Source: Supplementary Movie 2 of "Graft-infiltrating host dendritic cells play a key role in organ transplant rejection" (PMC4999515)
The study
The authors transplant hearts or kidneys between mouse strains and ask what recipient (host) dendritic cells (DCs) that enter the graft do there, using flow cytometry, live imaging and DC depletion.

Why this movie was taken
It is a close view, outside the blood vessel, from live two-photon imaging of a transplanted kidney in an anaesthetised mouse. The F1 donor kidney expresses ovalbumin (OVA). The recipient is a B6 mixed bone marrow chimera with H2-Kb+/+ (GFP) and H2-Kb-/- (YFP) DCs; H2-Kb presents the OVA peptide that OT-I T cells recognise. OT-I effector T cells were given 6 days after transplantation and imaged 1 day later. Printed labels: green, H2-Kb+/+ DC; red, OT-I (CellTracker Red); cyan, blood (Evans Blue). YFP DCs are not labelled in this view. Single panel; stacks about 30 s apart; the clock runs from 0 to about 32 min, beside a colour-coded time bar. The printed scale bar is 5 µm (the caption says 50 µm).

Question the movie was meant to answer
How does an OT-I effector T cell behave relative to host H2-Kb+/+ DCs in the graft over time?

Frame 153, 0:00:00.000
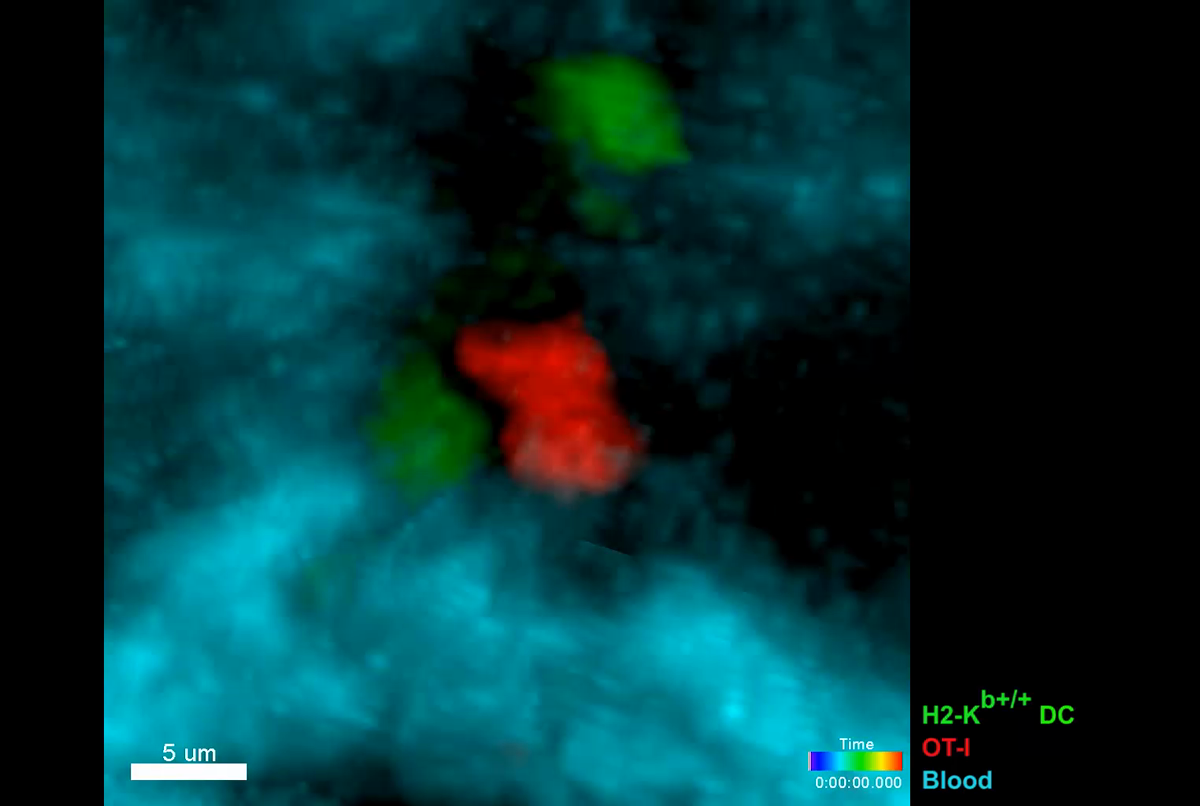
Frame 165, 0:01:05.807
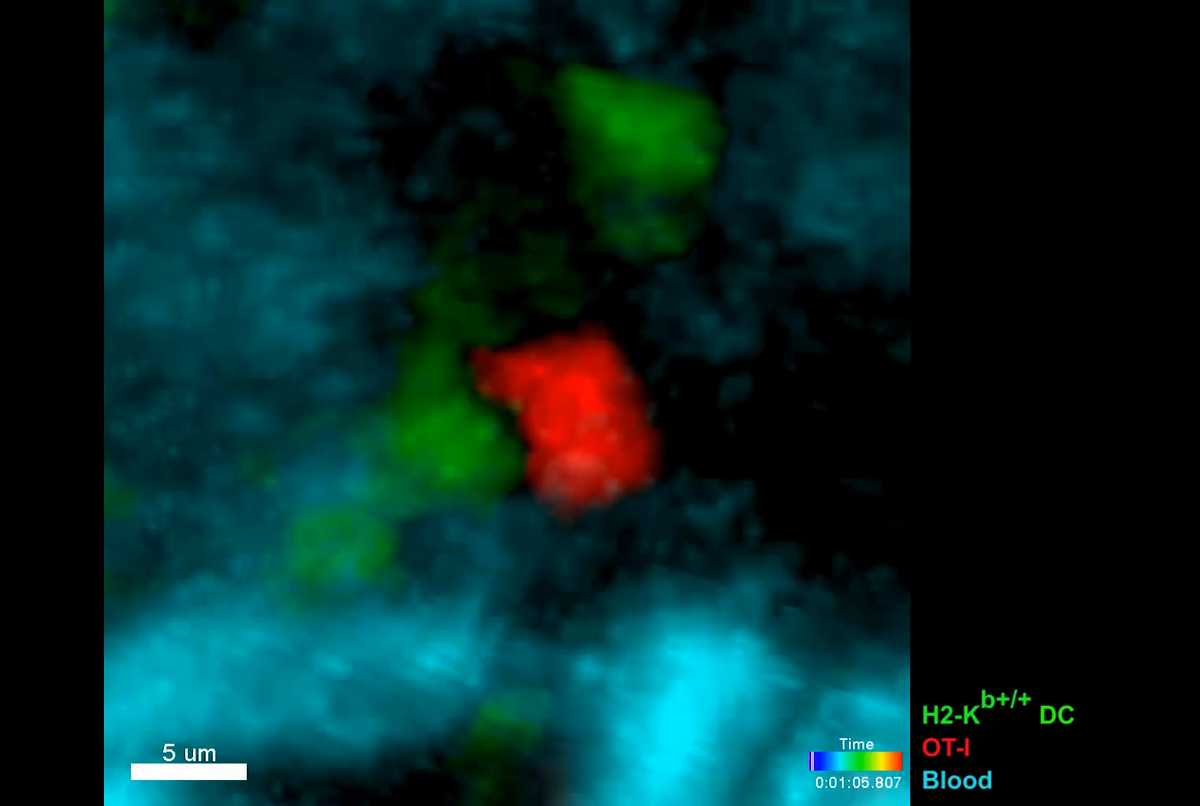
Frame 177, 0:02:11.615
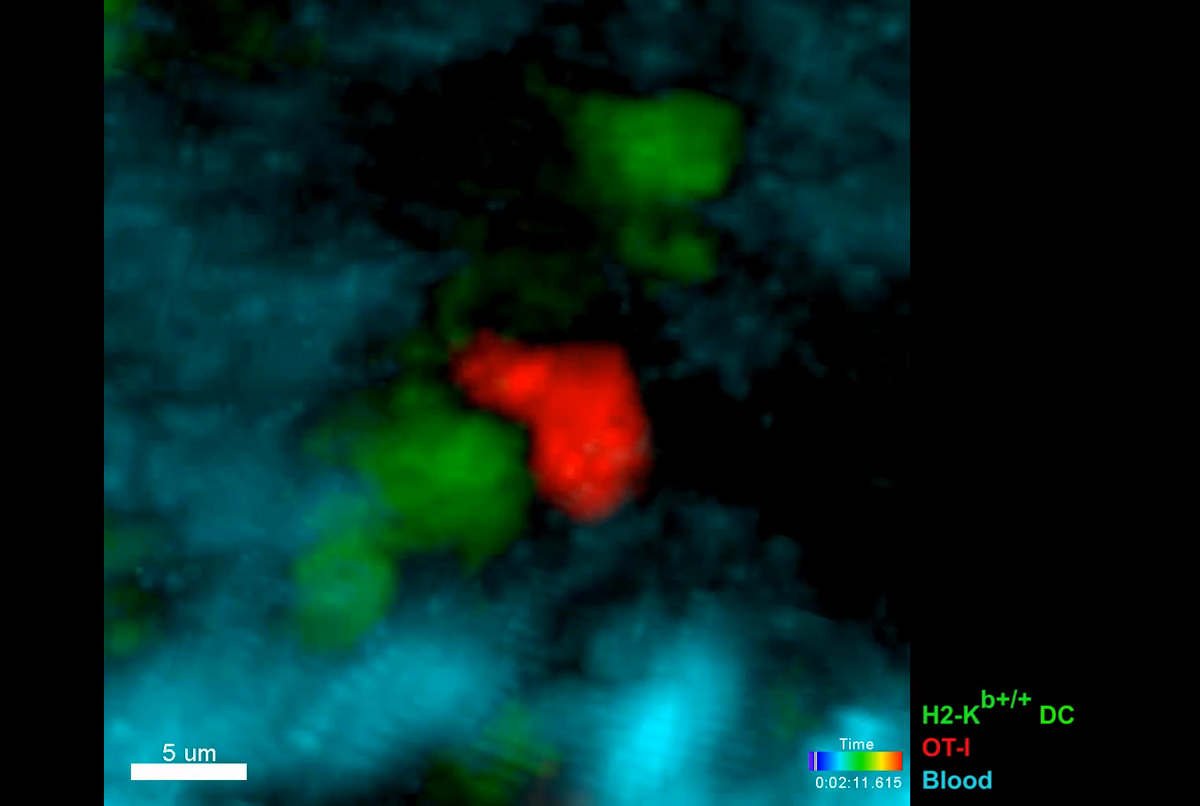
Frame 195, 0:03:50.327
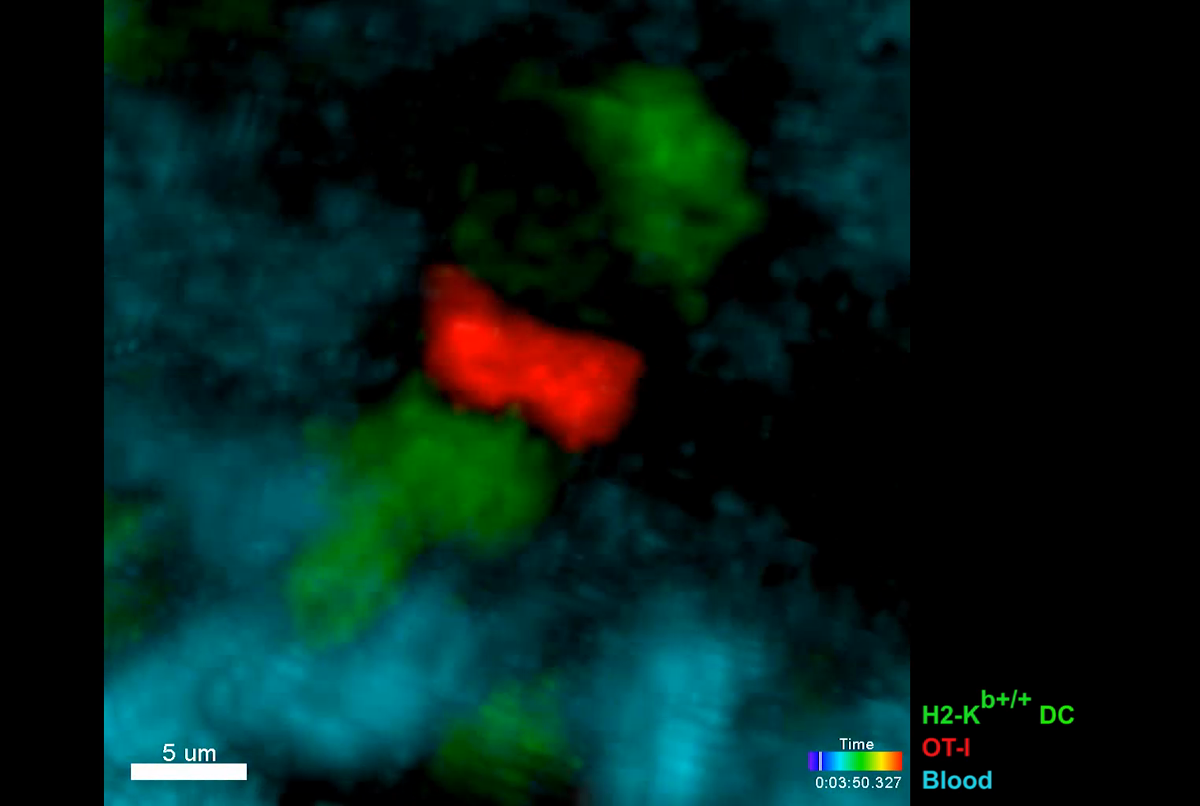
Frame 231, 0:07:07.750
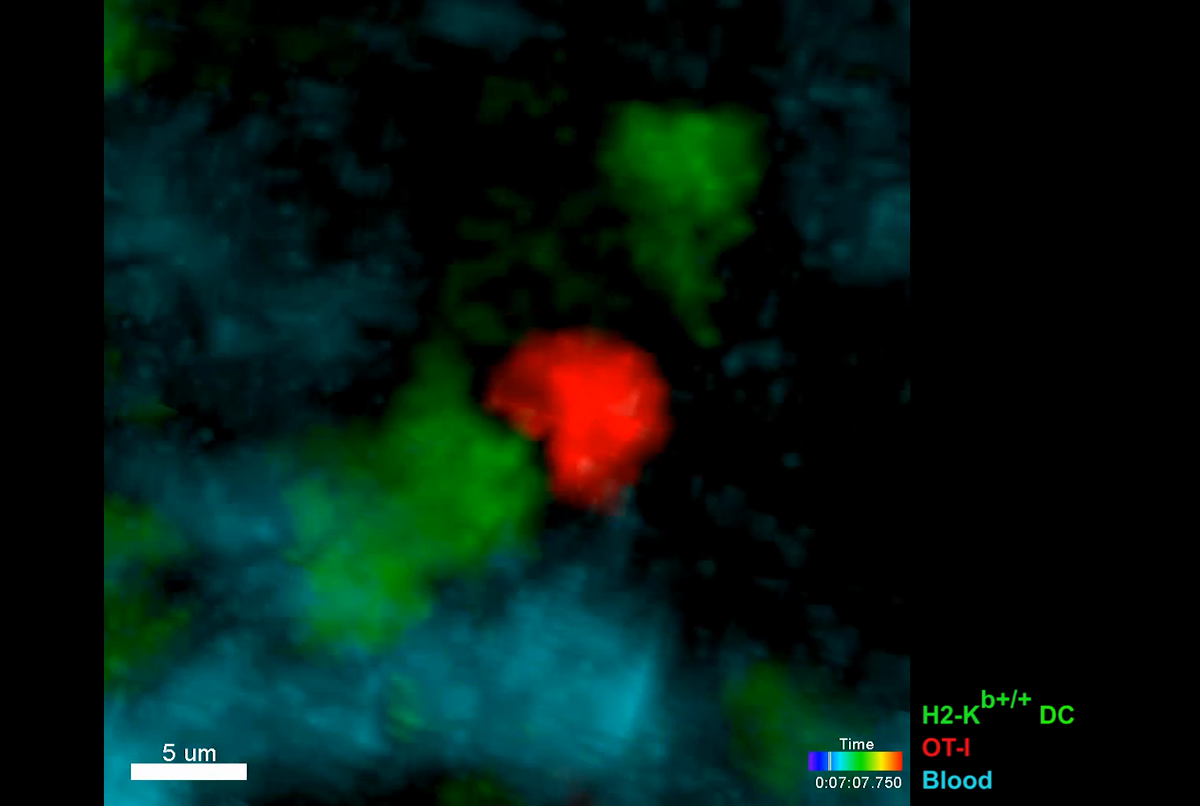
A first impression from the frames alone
The T cell shuttles between two preferred sites, as if hinged at the DC's shoulder. Seen: the OT-I cell does not sample the DC's outline evenly. It alternates between a flank site and an upper-end site and repeatedly bends with its hollow facing the same DC shoulder (2:11, 8:46, 12:03, 14:48-16:27, 24:40). It crosses the corner seven times but is not seen moving on to the DC's other sides. Dwells are uneven, from about 2 min to a long flank stay at about 12:03-19:11. Known: effector CD8 cells can keep mobile contacts (kinapses). Inference: a persistent adhesion at the shoulder with two unstable fronts could produce this switching, as could an L-shaped tissue gap that allows only two positions. Neither full arrest nor a free search describes it well.

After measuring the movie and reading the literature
T cell swings around one dendritic cell contact
In a transplanted mouse kidney, one killer T cell stayed against a host dendritic cell for the whole half hour while its body swung seven times between the dendritic cell's side and top, its contact region moving less than its body.

What counts against a general claim comes first. This is one T cell in one movie. In Movie 1, a different recording, the three tracked cells that touched green DCs in at least half their stacks did not shuttle this way (1, 1 and 2 crossings), while two cells with no green contact by mask reversed four times. No 3D data, adhesion reporter or fair H2-Kb-/- comparison is available, so cause is untested.

The movement itself is real. Over 60 stacks the cell alternated between the DC's flank and upper end, with seven switches and bouts of about 3 to 8 min. Crossing counts were 6-7 in every reference frame. Tissue motion does not account for it: the far DC shares some motion (r about 0.4) but moves about a third as much and crosses once.

'Two preferred sites' is less secure. Positions form two clusters when corrected for the far or near DC, but not in raw or whole-frame coordinates. Autocorrelated walks rarely match the corrected clustering; a walk in a box does in 6%. There is no evidence of a clock.

The hinge is partial. Green lies close to the cell in 60 of 60 stacks at a low threshold, but at the strictest setting 21 stacks lack contact pixels. Between states the mean contact patch shifts 0.8-1.3 µm while the body shifts 3.7 µm and the direction turns about 75°. Within the series the patch still wanders by up to 1 µm SD, over half as much as the body. The hollow faces the DC in 30 of 36 stacks where it is deep, but is mostly missing in the last bout. A convex corner alone favours such geometry, so adhesion is inferred.

The DC may take part: green is higher at the upper site when the T cell is away, but red rendering could hide green, and no leader was resolved.

The paper reports such long contacts and calls them stable; Figure 4e metrics would score this cell as slow and mostly arrested (1.7 µm/min, 73% of steps under 2 µm/min). Motion within the contact is not in what I read. The nearest precedent I opened is T cells staying for hours on 10 µm stimulatory spots while protruding in different directions. What is left as new is a single in vivo example of such a moving contact, switching around a DC corner. The decisive test is raw 3D tracks of many OT-I cells on both DC types and away from DCs, scored for body swing about a fixed contact.

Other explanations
(1) A tissue gap allows only two positions, without special adhesion: about 25%. For: box walk matches the clustering in 6.3%; Movie 1 cells without green contact also reverse. Against: contact is kept at the low threshold and the dark area to the right is not entered, though unlabelled tubule could fill it.
(2) The DC moves and the T cell is pushed or follows: about 12%. For: green is higher at the upper site when T is away (25) than at the flank site when T is away (9.9); DC top edge correlates with T position, r -0.65. Against: red may hide green, and DC-edge steps correlate only r -0.35 at lag 0, so no leader.
(3) Confined random walk with no preferred sites: about 10%; not excluded in raw or whole-frame coordinates.
(4) Drift, breathing or depth artefact: about 3%. For: the far DC shares some motion with T (detrended r 0.42-0.43, step r 0.34-0.42). Against: its detrended SD is 8-11 px against 30-33 px for T, with 1 crossing against 7; whole-frame step SD is 1.1-1.6 px, maximum 10.75 px, against switches of about 85 px.

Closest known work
PMC5775504 (opened at passages), nearest: T cells on 10 µm anti-CD3 spots stay for hours while kinapse motility continues, with protrusions in different directions and preferential retraction; it says in vivo imaging cannot tell synapse from confined kinapse. Same: durable contact with ongoing motility on a cell-sized stimulus. Differs: in vitro, resting T cells, no two-position switching in the passages read. Left as new: one in vivo example, in an allograft, with back-and-forth switching around a DC corner.
PMC3063765 (opened at passages): effector CD8 cells in Listeria foci, confined, some as kinapses, others arrested over 10 min. Differs: spleen infection, no hinge in the passages read.
PMC8752671 (opened at passages): OT-I cells on cognate DCs in vitro stay with one DC; no shuttling in the passages read.
PMC6743022 and PMC2700268 (abstract openings only): kinapse- and synapse-like contacts; CD8-DC slowing.
Search covered only openly licensed PMC titles and abstracts.

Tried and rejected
Rhythm: not shown, crossing count ordinary for correlated walks. Drift as the cause: rejected, though some shared motion exists. Finding Movie 2's crop in Movie 1: no consistent position, and clock steps differ. Lower-right vessel brightness as driver: r 0.19, steps -0.08. DC leading T or the reverse: no lag resolved. Two-site test on Movie 1 tracks: discarded, positive control failed and many tracks drift. Fixed overlap area as a pivot: not used, only 32-745 px of about 17,000 px occupied in 95% of stacks. Concavity position as a pivot (SD 12 x 9 px against 24 x 18 px for the centroid): not relied on, because frames were chosen by their concavity.

